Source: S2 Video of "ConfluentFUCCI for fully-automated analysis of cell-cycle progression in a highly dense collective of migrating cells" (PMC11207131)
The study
The authors present open-source software that segments and tracks nuclei in dense cell layers carrying the cell-cycle indicator FUCCI. They test it on MDCK II (dog kidney epithelial) cells stably expressing FUCCI, grown as two confluent layers separated by an insert and filmed after the insert is removed, leaving a wound-like gap.

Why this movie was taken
It illustrates the software's viewer (adapted from Napari) and its tracking. It is a screen recording: layer controls and list on the left, image on the right, slider and frame counter (0 to 59) below. Layers are phase contrast (grey) and Red, Green and Yellow Tracks, drawn as lines along nuclear paths. Red reports cdt1 (MKO2; G0/G1), green reports geminin (mAG1; S/G2/M), and yellow marks both together (G1 to S transition); newly divided cells are colourless. Images were taken every 10 min with a 10X objective; playback may be paused or repeated. No scale bar or clock is visible. Which experiment in the paper this is remains unsure.

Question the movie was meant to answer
What do the software's tracks show about where nuclei in each cell-cycle state are and how they move over time?

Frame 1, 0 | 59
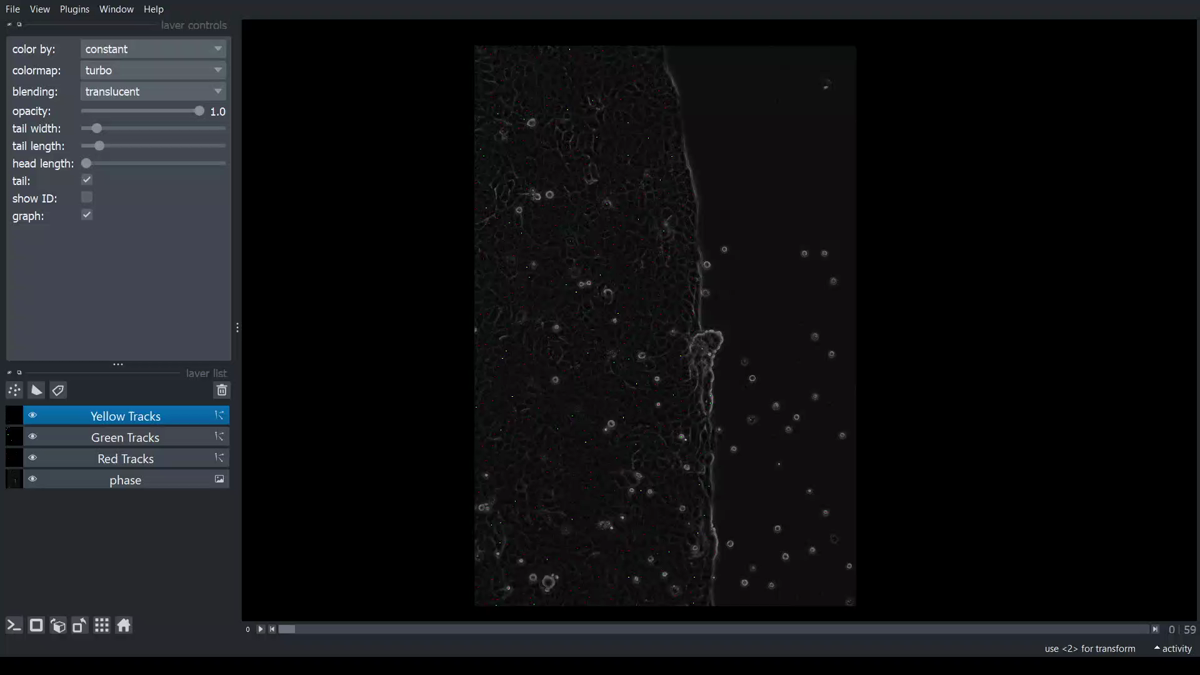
This is a sheet of MDCK kidney epithelial cells, joined by E-cadherin junctions and gripping the substrate through integrins, that has just gained free space on one side. In such sheets, crowding generally holds cells in G0/G1 through contact inhibition, partly by keeping YAP out of the nucleus. A free edge lets Rac-driven lamellipodia pull border cells outward, and the stretch passed back through junctions can promote S-phase entry. FUCCI reads this out through timed degradation: cdt1 reporter accumulates in G0/G1, geminin reporter in S/G2/M, and both overlap at the G1-to-S transition. The experiment asks whether cycle state and movement are linked across the sheet.

Here the layer is confluent, with small, tightly outlined cells right up to the margin. That margin is nearly straight and shows no obvious leader-cell fingers, so it still carries the insert's imprint and migration has barely begun. Partway along it, cells are heaped into a bright, thick clump and ridge, probably peeled or folded when the insert was lifted. Round, bright bodies in the gap and over the layer are probably detached or dying cells, though some within the layer could be mitotic. Tracks are only points so far; cdt1-positive nuclei seem to outnumber geminin-positive ones, consistent with a crowded, mostly G0/G1 population.

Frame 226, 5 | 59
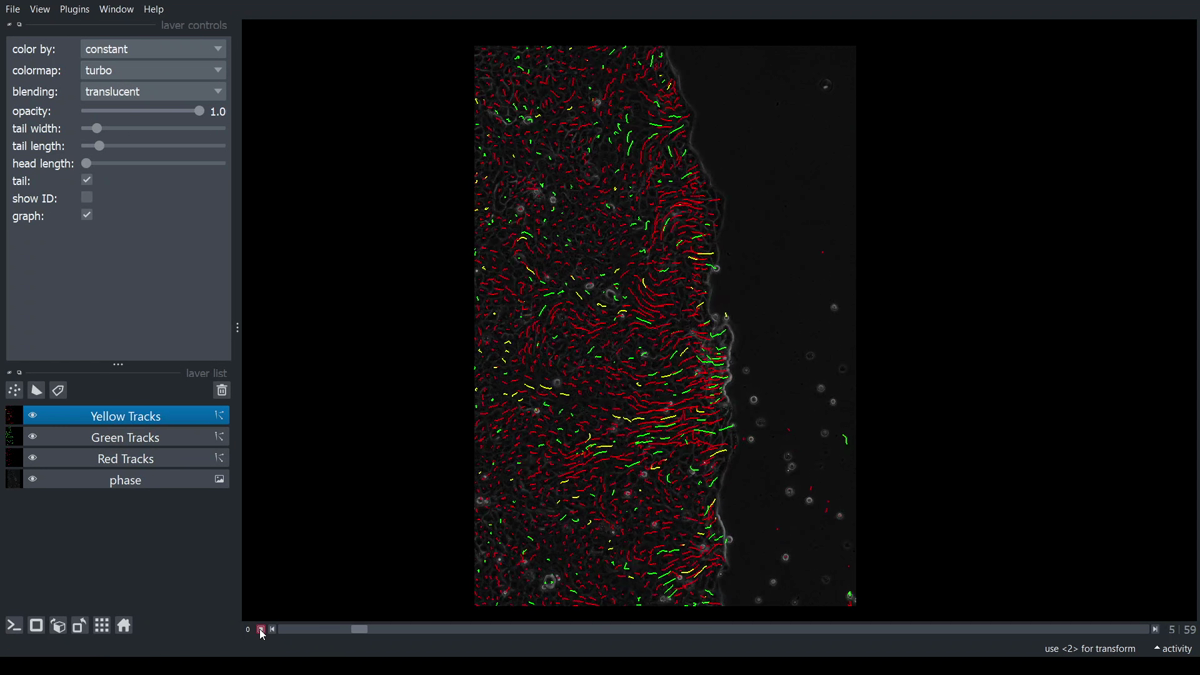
Within about 50 minutes the sheet has begun migrating collectively into the gap. Along most of the margin, the border has moved outward and now undulates gently, with no distinct fingers yet. Behind it, nuclei have left long, parallel tracks pointing toward the free space. Deeper in, tracks are only about half as long and loosely aligned, yet on average they already drift toward the gap, so these crowded cells are slow but not fully jammed. One stream of aligned motion reaches many rows back from the lower-middle margin, so the pull is probably passed through E-cadherin junctions, with follower cells crawling too.

The heaped clump has begun to flatten into the advancing edge, although its ridge is still a thick, bright rim. Nuclei tracked inside it move outward, supporting a fold of living cells that is respreading.

Cdt1-positive G0/G1 nuclei clearly dominate. Geminin-positive and double-positive nuclei are scattered among them and move along with their neighbours, with several geminin tracks at the respreading margin. This interval is probably too short for release from crowding to have driven S-phase entry, so that mix likely predates migration. The few tracks in the gap are probably drifting debris or detached cells.

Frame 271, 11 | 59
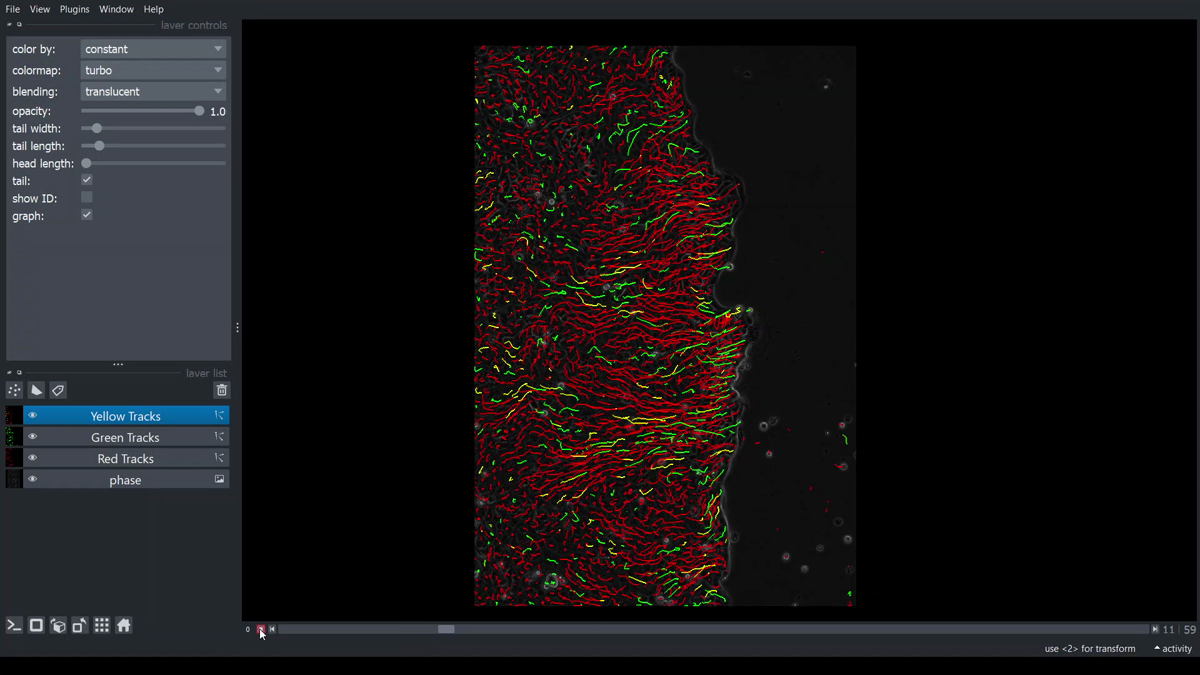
Collective migration is becoming better aligned across the sheet. Over about an hour, long, nearly parallel nuclear paths have replaced short, disordered ones through much of the middle of the layer. Tracks also lengthen simply because they span more time, so their shared direction is the stronger evidence. Nuclei near the margin and many rows back become more aligned over the same hour, with paths grading from long near the edge to short in the far interior. Tension passed quickly through junctions, or the relaxation of crowded cells, fits this better than rows starting strictly one after another. The far interior and the upper and lower parts stay less ordered.

The margin advances unevenly: two broad bulges push forward, leaving a concave notch between them, while the lower margin barely moves. Local differences in traction or adhesion could explain this, perhaps a legacy of the fold.

Geminin-positive and double-positive nuclei travel parallel to cdt1-positive neighbours, suggesting that mechanical coupling sets the direction whatever the cycle state. Cdt1 still dominates, with no clear wave of S-phase entry. Many round bodies have left the gap, supporting loose cells or debris.

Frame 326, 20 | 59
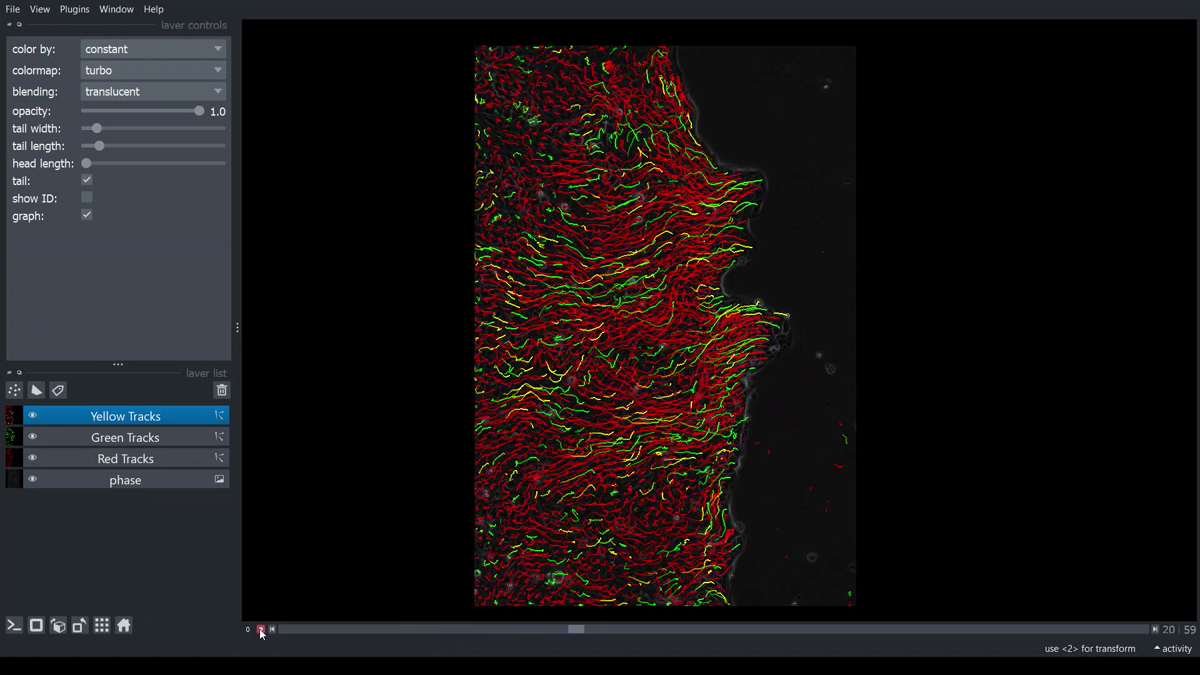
The sheet's two bulges have sharpened into finger-like protrusions over about 90 minutes, while the notch between them has stayed almost pinned and so deepened relative to the tips. Nuclei behind the notch swerve toward the lower finger, and some along the upper margin slide parallel to the edge toward the upper one, so the fingers draw in cells from the sides as well as from behind. Tip cells probably lead through Rac-driven traction. In other MDCK sheets, RhoA-dependent actomyosin cables restrain the edge between fingers, and the smooth, concave notch fits this, though poor local adhesion could also explain it.

Aligned motion now spans the middle of the layer to the far side of the field, while the upper interior and parts of the lower layer remain disordered.

Geminin-positive and double-positive nuclei lie at both tips, but some were already near the lower tip earlier, so their presence need not mean leading triggered S-phase entry. Cdt1-positive cells still dominate the moving streams.

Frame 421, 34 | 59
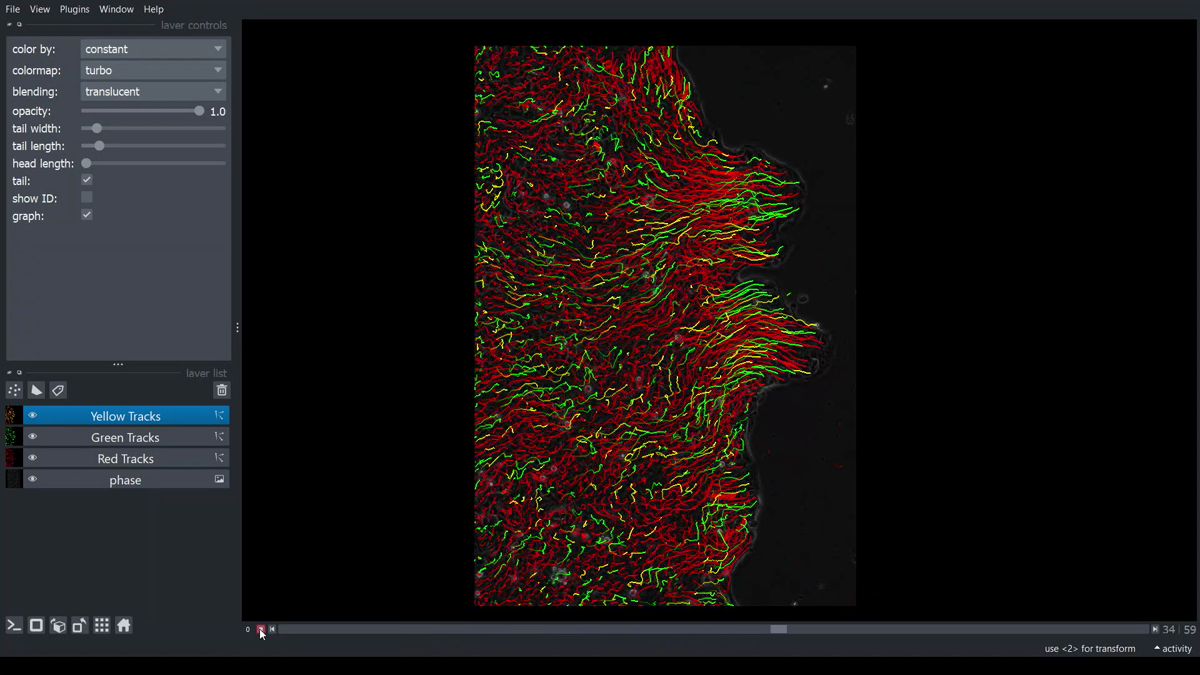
The two fingers have become the main outlets for the sheet's movement over about 140 minutes, advancing and broadening. Their flanks partly close the notch, with cells on the lower flank fanning sideways into it while its floor gains less than half as much ground as the tips. Just below the lower finger, the margin is nearly stalled and concave, and nuclei behind it turn along the edge before streaming into the finger. Beyond that recess, a small third bulge has swelled from the slow lower margin. Traction at the finger fronts, relayed through junctions, probably draws these cells in, while an actomyosin cable or stronger local adhesion could hold back the recess.

Farther back, long parallel paths have broken into shorter, less aligned ones, so the deep flow seen earlier has slowed and focused behind the fingers. State changes or tracking losses could also shorten paths, but the newest segments are short too, so much of the slowing is real.

Geminin-positive nuclei now form conspicuous groups in the upper finger and along the notch flank. Stretch-driven S-phase entry is plausible by now, but cells already in S/G2 could simply have been carried there. Many cdt1-positive nuclei share the same streams, so advance does not require S/G2 state.

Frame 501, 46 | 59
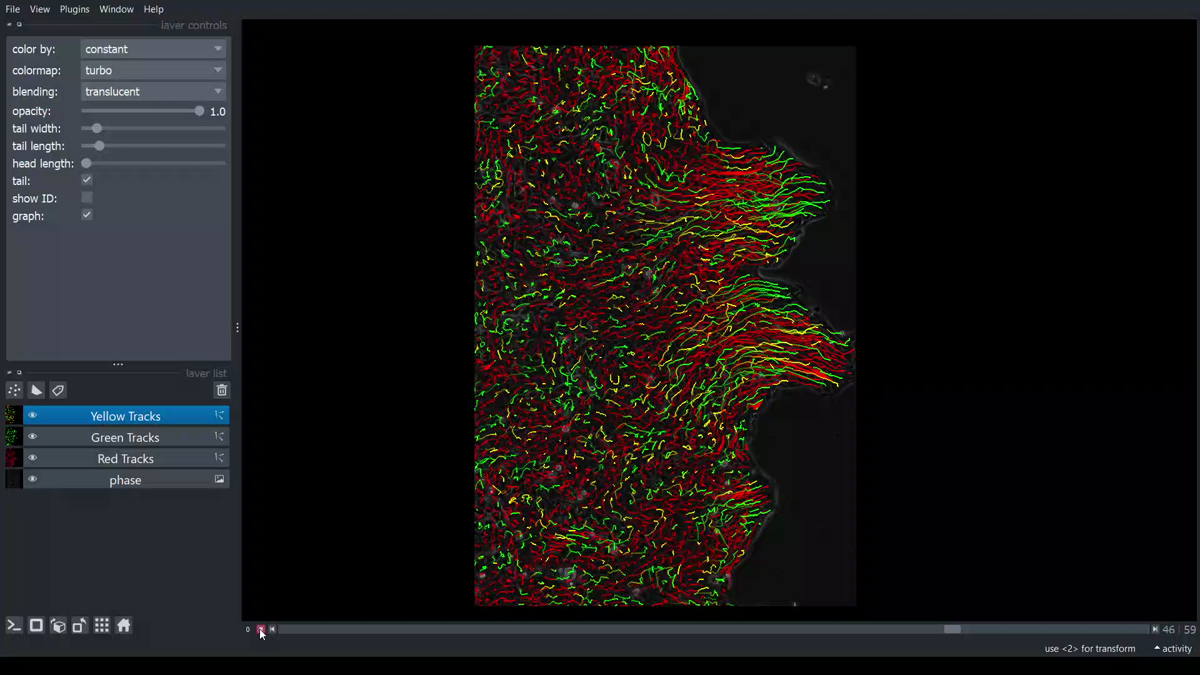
Over about two hours, long-range movement has become confined almost entirely to the fingers. Both advance, and the lower one reaches the limit of the field, so its tip will be hard to follow. The small third bulge on the lower margin, after a pause, pushes out again with a fan of aligned nuclei. The two concave edges now behave differently: the notch floor gains most of the upper tip's advance as its flanks converge, whereas the recess below the lower finger gains almost nothing, still consistent with actomyosin restraint or strong local adhesion there.

Deeper in the sheet, nuclei leave mostly short, disordered paths, and they now drift at only about a quarter of the fingers' pace. Coordinated pull probably no longer reaches that far, although broken tracks could exaggerate the loss.

Interior cdt1 tracks look sparser, with geminin and double-positive tracks more prominent. G1-to-S progression could explain this; colourless newborn cells or missed nuclei may contribute. Geminin is especially common near the upper tip, whereas the lower finger keeps a strongly cdt1-positive core, so leading is not tied to one state.

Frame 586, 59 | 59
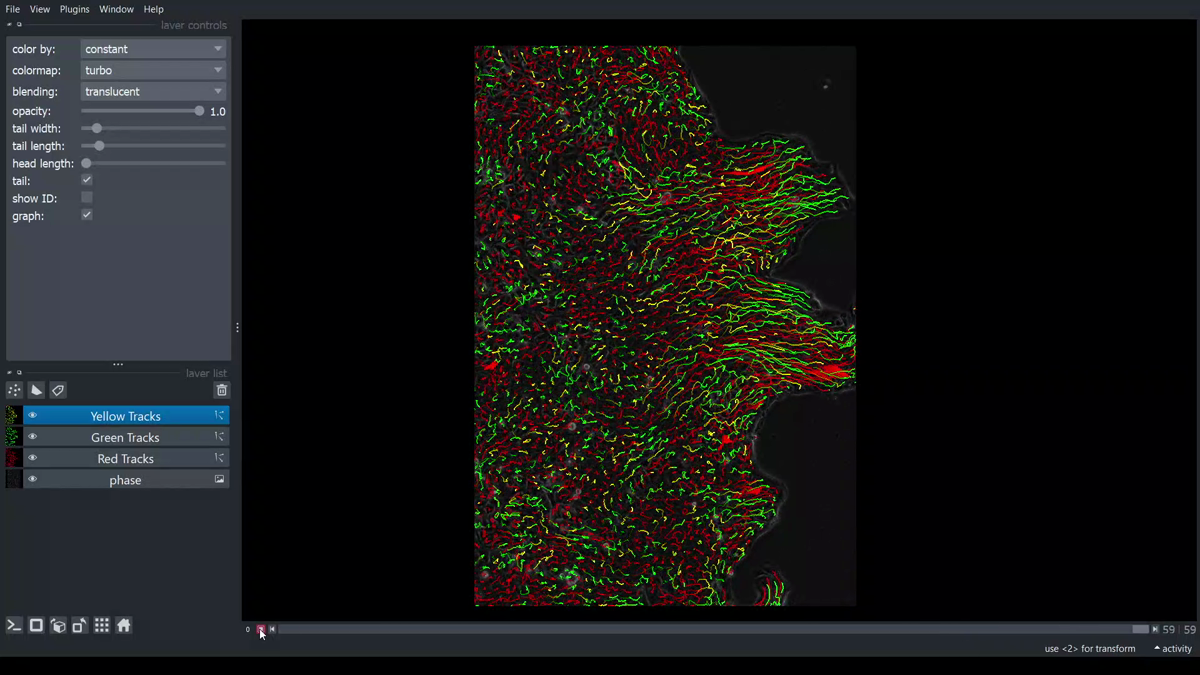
Over roughly the last two hours, the sheet has kept channelling cells into its two main fingers. The upper finger broadens into a blunt, lobed front with fanned nuclear paths, as if traction is now shared among several edge cells; in other epithelial sheets, an outgrowth can pass from one leader to several (PMC6110746). Its tip comes close to the limit of the field, which the lower finger has already crossed. The notch floor still gains ground, about two-thirds as much as the upper tip, whereas the recess below the lower finger hardly advances, so restraint persists there, whether actomyosin or adhesion. The third bulge gains about half as much as the upper tip. A separate group of cells, probably another part of the sheet, enters from below along curved paths.

Geminin-positive nuclei now crowd the upper front and the lower finger's notch-facing flank, while cdt1-positive cells still fill much of the lower finger's core. Stretch and spreading may favour S-phase entry, but transport and ageing of an existing S/G2 cohort remain possible. Interior nuclei in all states stay mostly short-pathed, so position relative to the fingers predicts movement better than cycle state. Dense cdt1 knots are probably linking errors.

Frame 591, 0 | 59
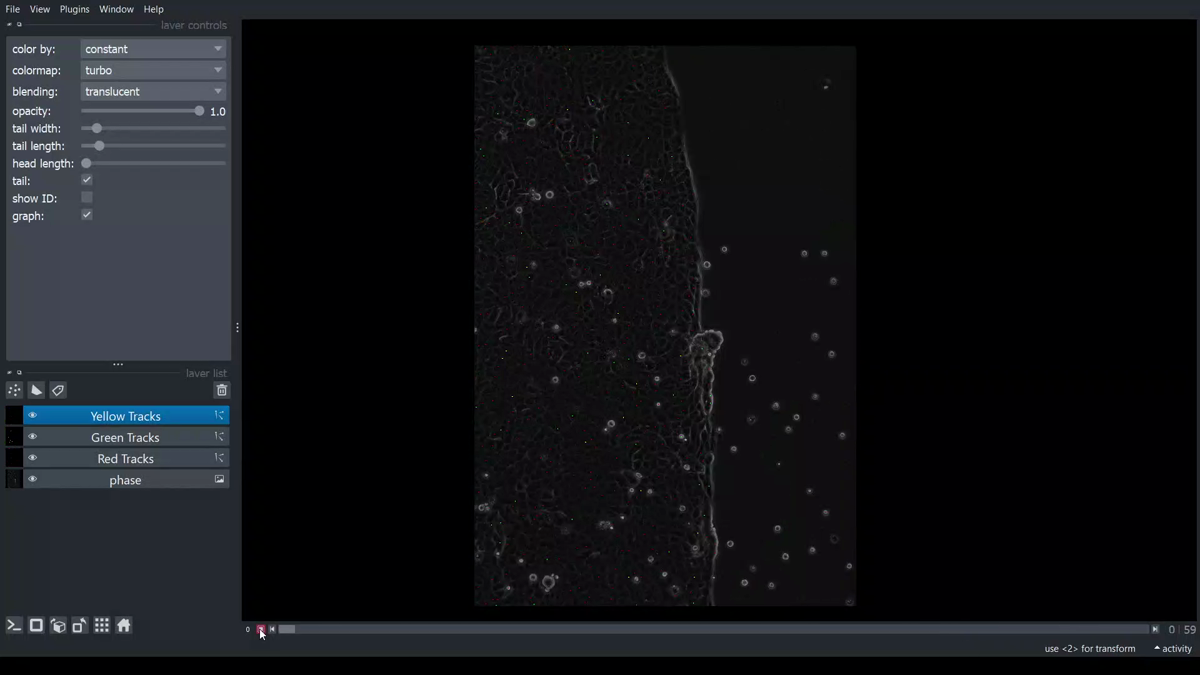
The sheet has not retracted: playback has returned to its first time point, so we again see the intact margin and heaped fold just after insert removal, with tracks reduced to points.

Comparing this start with the end, about 10 hours later, shows how unequally the margin advanced. The lower finger grew out around the folded clump, where spare cells or altered adhesion may have favoured it. The upper finger, however, arose from smooth edge with no visible fold, so a fold is not required, and traction differences among ordinary border cells probably suffice. The lower part of the ridge also borders the later recess, so the fold alone does not predict outgrowth.

Neither concave edge was truly pinned: the notch floor gained nearly half as much ground as the upper tip, and the recess below the lower finger about a quarter. The lowermost margin, beyond the third bulge, moved least. Most round bodies in the gap are absent at the end, supporting loose cells or debris.

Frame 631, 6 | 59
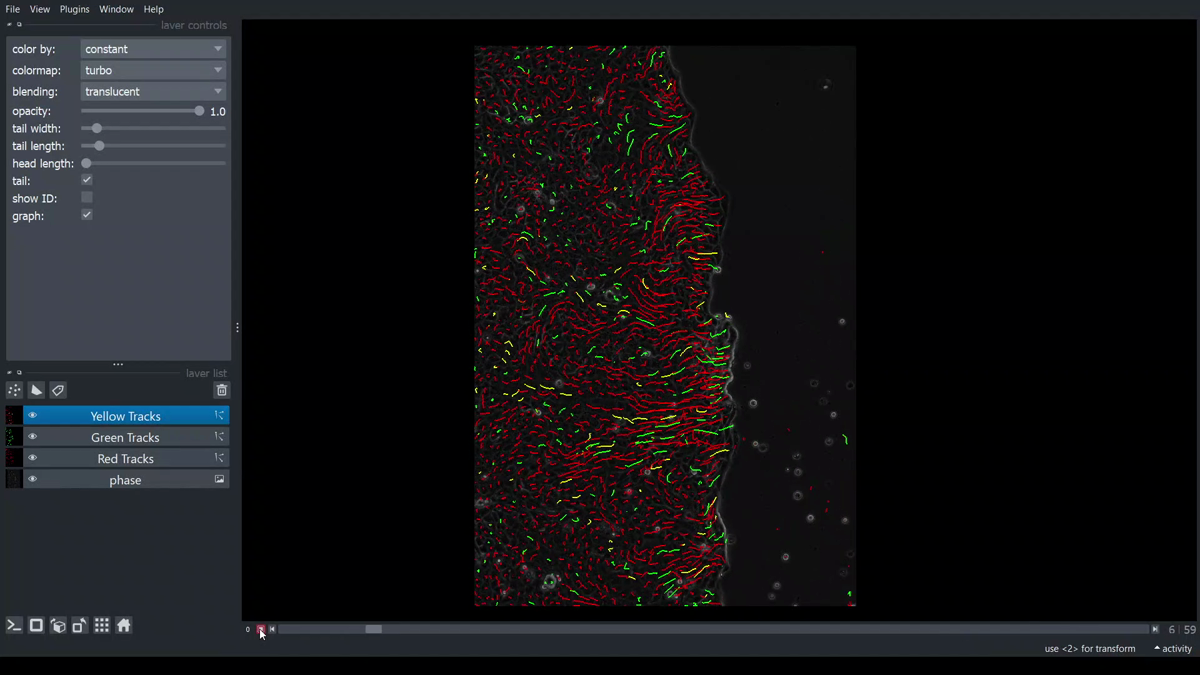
This second pass through the first hour shows that coordinated flow begins quickly, and not strictly from the edge inward. By about 20 to 30 minutes, nuclei many rows behind the fold already leave parallel paths toward the gap, while the margin in front of them has hardly moved. Rapid transmission of tension through junctions would explain this, as would outward relaxation of cells that had been compressed under the insert. In other epithelial sheets, cells behind future leaders raise their traction and stress before those leaders appear (PMC6110746), so followers could also be active here.

By one hour, the smooth upper edge has advanced furthest. The margin at the fold has gained less than the length of many nuclear paths behind it, so followers are probably moving into the fold as it merges with the edge. Just above the upper bulge, nuclei already run steeply along the margin, so sideways convergence precedes finger formation.

Geminin-positive and double-positive nuclei join the stream alongside the cdt1-positive majority, which again argues for mechanical coupling across cycle states.

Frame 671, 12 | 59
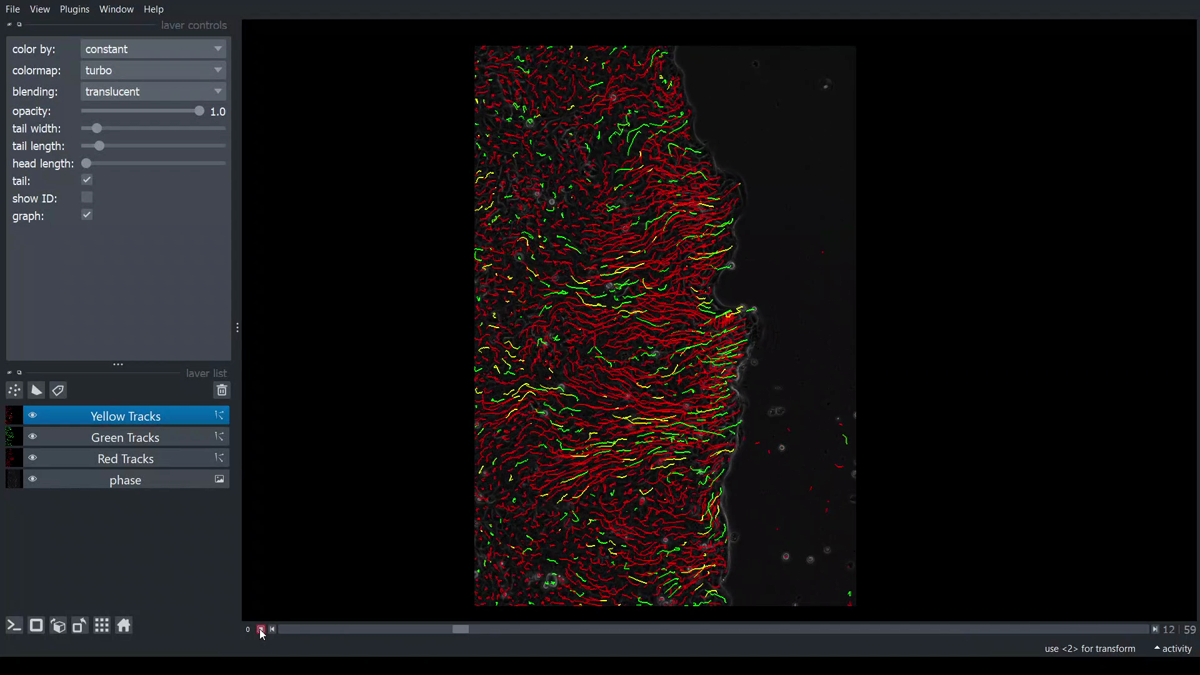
The sheet is making its notch by holding one short stretch of edge still while its neighbours move past it. Over this hour the notch floor gains almost nothing, while the upper bulge and the former fold both push out steadily, and the recess rounds into a smooth arc. I noted that recesses gained ground by the end; here that gain must come mostly later. An actomyosin cable under tension would smooth the arc this way, but poor local adhesion is not excluded.

Nuclei behind the notch keep moving, and many slant toward the former fold, so their neighbours divert them instead of the floor stopping them. Along the slow lower margin, nuclei already leave steep paths parallel to the edge, hours before that edge looked stalled.

Many geminin-positive tracks at the former fold's front extend ones present an hour ago. At least these cells were therefore in S/G2/M before the finger formed, and leading did not trigger their S-phase entry.

